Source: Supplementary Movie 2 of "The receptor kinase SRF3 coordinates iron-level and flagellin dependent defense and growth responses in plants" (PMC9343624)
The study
The authors work on SRF3, a leucine-rich repeat receptor kinase of Arabidopsis thaliana, and test what part, if any, it plays in root responses to low external iron and to a bacterial flagellin peptide.

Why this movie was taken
It belongs to a set following root growth live over the first hours after a change of iron supply; a companion movie shows wild type under the same two conditions. Here the plants are srf3-3, a mutant of the SRF3 gene in the Col-0 background. Seedlings were grown for 5 days on iron-sufficient medium, then moved (about 45-60 s) to a culture chamber with iron-sufficient (+Fe) or iron-free (–Fe) medium. Transmitted-light (brightfield) imaging with a 2x objective; no fluorescent marker. Two roots are shown side by side, tips pointing down: +Fe on the left, –Fe on the right. One image every 5 min for 12 h (145 frames); the clock at top left is in minutes (0 to 720). No scale bar is visible.

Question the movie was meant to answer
How do srf3-3 roots grow over 12 h in +Fe compared with –Fe medium?

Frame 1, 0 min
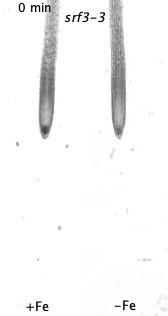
Each seedling root grows from its tip. Stem cells around the quiescent centre feed a meristem of small dividing cells, whose descendants then elongate several-fold by taking up water into their vacuoles while their walls loosen. That expansion drives the cap forward, so tip advance mostly reports how fast cells elongate, with division supplying new cells over hours. Iron enters through the epidermis, and in Arabidopsis generally, reduction by FRO2 and uptake by IRT1 rise when iron runs short. SRF3, a receptor kinase, is a candidate for linking external iron to growth. Here it is mutated, so the test is whether srf3-3 roots still adjust growth when iron is withdrawn, which needs comparison with wild type.

At time zero both roots look intact and alike: straight, similarly wide, tapering to caps at the same level. The dense spot in each cap is probably the starch-filled columella, which senses gravity; the paler stretch behind it fits the meristem, grading shootward into tissue where elongation would begin, though cell borders are not resolved. The +Fe columella looks somewhat denser, which may be focus or root-to-root variation. Both roots came from iron-sufficient medium moments ago, so internal iron stores should still match, and any early divergence would more likely reflect sensing of external iron than exhaustion of reserves.

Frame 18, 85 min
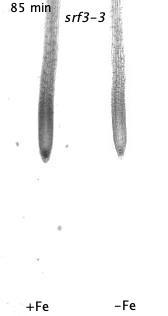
Both srf3-3 roots keep elongating, so cell expansion behind the meristem continues with or without external iron. By 85 min the +Fe tip has advanced about one and a half root widths, and the –Fe tip roughly four-fifths as far. The gap builds gradually across the interval: in the first 15 min the –Fe columella already moves forward at about four-fifths of the +Fe pace. The pale cap beyond it fades from view as that root loses focus and contrast, so the outer edge wrongly seems to stall. The paling of the –Fe tissue then is for the same reason not evidence of physiological change.

Both roots also start fast and slow by roughly a third over this interval. Because +Fe and –Fe share it, recovery from transfer is a likelier cause than iron, perhaps through a brief change in wall loosening or water uptake.

The modest –Fe deficit is too early to reflect drained iron stores or a shortage of new cells. It could be a weak response to iron withdrawal or simply a difference between two roots. Growth without iron is not arrested, which would fit a mutant with a weak response, but one root per condition leaves that open.

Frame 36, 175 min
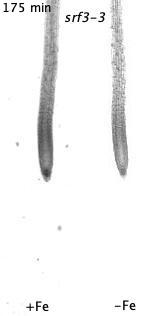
Both srf3-3 roots sustain steady elongation, and the root without external iron now keeps full pace with its +Fe neighbour. Over these 90 min each tip advances about one and a quarter root widths with no visible pause, so the +Fe lead of about a third of a root width neither grows nor clearly shrinks. The early –Fe deficit is therefore not deepening, which argues against progressive inhibition. The –Fe tip also leans slightly to one side as it advances, while the +Fe tip still grows straight.

In the +Fe root, the dense, fine-grained tissue behind the cap moves forward with the tip at roughly constant length. This suggests that cells leave the meristem, probably vacuolating and elongating, about as fast as division replaces them. The –Fe root shows a similar but fainter progression.

Three hours without external iron has not visibly restrained expansion here. In the companion wild-type movie the –Fe root covers only about half the distance of its +Fe neighbour over the same interval, so the mutant pair lacks a slowdown that is already plain there. Loss of an SRF3-dependent brake would explain this, although stored iron may also be supporting growth.

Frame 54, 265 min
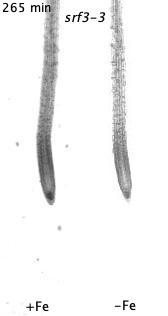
Both srf3-3 roots still elongate at matching, steady rates: each tip advances about one and a half root widths in 90 min, slightly more than in the previous interval. Over four hours without external iron have therefore not slowed expansion in the –Fe root, and the early offset persists almost unchanged.

The +Fe root now also curves, joining the slight lean that the –Fe root already had, and both tips drift further toward the same side. Cells on the outer flank must be elongating more than those on the inner flank, probably through an auxin difference that restrains expansion on the inner side. Because both roots turn the same way, iron supply is an unlikely cause. Contact with the medium or the intrinsic waving of Arabidopsis roots could produce such a turn; gravity should oppose it if the tips point down as they appear to.

Small bumps become clearer along the older flanks of both roots, probably young root hairs emerging from epidermal cells that have finished elongating. The dense tissue behind the +Fe cap keeps nearly the same length, supporting continued balance between cell supply and exit into elongation.

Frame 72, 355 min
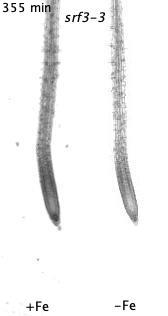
Both srf3-3 roots keep elongating steadily, and almost six hours without external iron has still not slowed the –Fe root. Each tip advances about one and a half root widths in 90 min, without a pause. The –Fe tip may have closed part of its small early deficit, but the difference is too slight to call faster growth.

Behind the elongating tissue, epidermal cells are maturing in both conditions: the bumps seen earlier have lengthened into short projections, supporting their identity as root hairs, which extend by tip growth. The dense distal zone stays roughly constant in length in the +Fe root, so neither root shows signs of meristem exhaustion or premature differentiation at the tip.

Both tips now head more obliquely to the same side, the –Fe tip somewhat more so, and differential elongation across the root persists. With gravity expected to pull both tips back toward vertical, contact with the medium or intrinsic waving remains the more plausible source of the drift.

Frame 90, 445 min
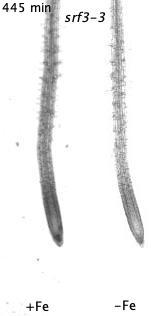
Both *srf3-3* roots keep elongating without a pause, and the root lacking external iron has now caught up. Over 90 min the +Fe tip advances about one and a quarter root widths, a little less than before, while the –Fe tip keeps close to its previous pace at nearly one and a half, leaving the caps almost level. The –Fe root thus closes the gap mainly because its +Fe neighbour slows slightly, so this does not show that iron withdrawal stimulates growth. It does show that expansion is sustained after seven hours without iron.

The –Fe tip still advances obliquely, whereas the +Fe tip now heads more directly downward. Growth across its two flanks is probably evening out, perhaps through gravitropic correction, so the shared drift is weakening.

Root hairs appear closer to the tip in both roots as epidermal cells mature. The dense zone ends about four root widths behind the tip in both; any shortening since the first hours is within the uncertainty of its diffuse edge, so cell supply still roughly balances exit into elongation.

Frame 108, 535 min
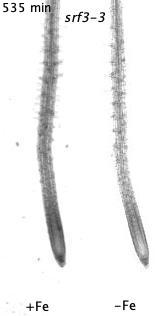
Both *srf3-3* roots keep elongating at matching rates, so nearly nine hours without external iron still has not restrained cell expansion. Each tip advances about one and a third root widths in 90 min without a pause, and the caps stay level. The –Fe root's earlier gain has not continued, so nothing here suggests that iron withdrawal stimulates growth.

The –Fe tip now also turns more directly downward, as the +Fe tip did before it. Its flanks are probably elongating more evenly, which fits gravitropic correction, although release from contact could look similar. The older +Fe bend and the root-hair-bearing tissue behind it stay in place, so those cells have essentially stopped elongating and expansion nearer the tip drives the advance.

New hair bumps appear nearer the tip in both roots. The dense +Fe zone keeps its length over this interval, so meristem depletion is unlikely.

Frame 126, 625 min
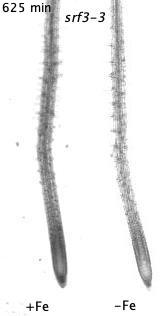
Both *srf3-3* roots keep elongating steadily, and more than ten hours without external iron has still not restrained the –Fe root. Over 90 min each tip advances about one and a third root widths, leaving the caps about level. In the companion wild-type movie the –Fe root still covers only about two-thirds of the +Fe distance over the same interval, so the mutant's parallel growth fits loss of an SRF3-dependent brake. Richer iron stores could contribute: in other work *srf3-3* seedlings hold more iron than wild type, even after days on limiting iron [PMC13666039].

The +Fe tip now grows almost straight down and the –Fe tip is steepening, suggesting that elongation across each root's flanks has become more even. Gravitropic correction remains plausible, while the older bends persist in tissue that has stopped elongating.

Existing hairs hold their positions along the mature root, and new bumps appear below the +Fe bend, so epidermal differentiation follows the advancing tip. The dense zone stays about the same length in both roots, again consistent with cell production balancing exit into elongation.

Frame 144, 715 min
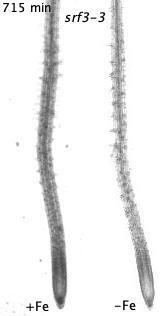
Both *srf3-3* roots keep elongating to nearly the end of the 12 h, so the root without external iron shows no late decline in cell expansion. Over these 90 min each tip advances about one and a third root widths without a pause, and the caps finish level. In the companion wild-type movie the –Fe root at this stage still advances at only about half the pace of its +Fe neighbour. The contrast fits SRF3 helping to restrain growth when iron is withdrawn, although each movie shows a single root per condition.

The +Fe tip now points straight down, even drifting slightly back, and the –Fe tip steepens more slowly. Their flanks are probably still adjusting elongation through gravitropism, with no need to invoke iron, while older bends and hairs stay in place on mature tissue.

The dense zone keeps following the tip in both roots, ending about four root widths behind it. Cell production therefore still roughly matches exit into elongation, and meristem depletion remains unlikely with or without external iron.

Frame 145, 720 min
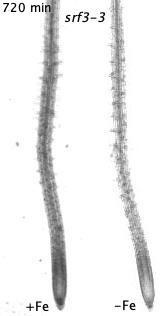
Both *srf3-3* roots are still elongating when the movie ends. In these last 5 min each cap moves forward by slightly less than a tenth of a root width, about what the earlier steady rate predicts, although so small a step cannot reveal a difference between the roots. The hairs and older bends stay in place, so expansion remains confined to tissue near the tip. Grain shifts in the –Fe tissue show no clear cellular change.

Over 12 h, this mutant root kept expanding its cells without external iron as far as its +Fe neighbour, apart from a small deficit that built up in the first 85 min and was later made good. Continued growth shows that iron supply, probably from internal stores, did not become limiting. The companion wild-type –Fe root covered only a little over half the distance of its +Fe neighbour, so the mutant's persistence suggests that SRF3 helps turn low external iron into early growth restraint. One root per condition cannot establish that, nor show which signalling step is lost.

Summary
A root advances because the meristem supplies cells that then elongate by taking up water as their walls yield; older cells stop expanding and form hairs. Both *srf3-3* roots ran this system for the full 12 h. Both began fast and slowed by about a third over the first 85 min, probably after transfer, then grew steadily. The –Fe root moved at about four-fifths of the +Fe pace during that time, fell about a third of a root width behind, matched it from then on, and drew level by about 445 min, largely because the +Fe root slowed slightly. Both had travelled about eleven root widths by 720 min.

The –Fe tip leaned to one side from early on and the +Fe tip joined it after 175 min; both were most oblique around 265 to 355 min, then straightened downward, the +Fe root first. Elongation across their flanks thus became unequal and then evened out. Hair-bearing tissue stayed in place while new bumps followed the tip, confining expansion to the distal root. The dense zone kept ending about four root widths behind each tip, giving no sign of meristem exhaustion.

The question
*srf3-3* roots grew equally far in +Fe and –Fe medium. Tips start level at 0 min, differ by about a third of a root width from 85 to 265 min, and are level at 445, 625 and 720 min. Growth neither arrested nor declined late without iron.

The companion wild-type movie shows what is missing: its +Fe root travelled about fourteen root widths and its –Fe root about eight, and over 85–175 min the –Fe root already moved at half the +Fe pace. The mutant thus lacks the wild-type slowdown in this pair, and its –Fe root outgrew the wild-type –Fe root. The mutant +Fe root also grew less than the wild-type +Fe root, so part of the equality may come from a lower baseline. With one root per condition the movies illustrate rather than prove a need for SRF3. In other work, *srf3-3* roots showed a smaller growth reduction than wild type over the first 12 h of low iron, as did mutants carrying an SRF3 that cannot be ubiquitinated at five lysines, while normal SRF3 restored the response [PMC13666039].

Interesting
First, *srf3-3* seedlings hold more iron than wild type, on sufficient iron and after days of limiting iron [PMC13666039]. The –Fe root may therefore keep growing because it is better stocked, because it fails to signal low iron, or both. The movie cannot tell. A live ferrous-iron sensor, with wild type and mutant first matched for internal iron, would separate them.

Second, visible hairs reach only about a third to a half of a root width and scarcely lengthen in the last hours. Stopping is not itself abnormal: in other work wild-type hairs nearly stop about 4 h after initiation [PMC4783376]. They are short, though, against about 0.6 mm on favourable media [PMC9466613]. Wild-type +Fe hairs in the companion movie are also short and static, so chamber, medium or hairs leaving focus are likelier causes than the mutation; z-stacks would show.

Third, both roots bend the same way and then straighten, the –Fe root later. The wild-type +Fe root does the same but the wild-type –Fe root hardly bends, so neither genotype nor iron alone explains it. Waving and skewing driven by touch and gravity, known from Arabidopsis on tilted agar [PMC3276130], are plausible; rotated chambers and an auxin reporter in replicated roots could test this.

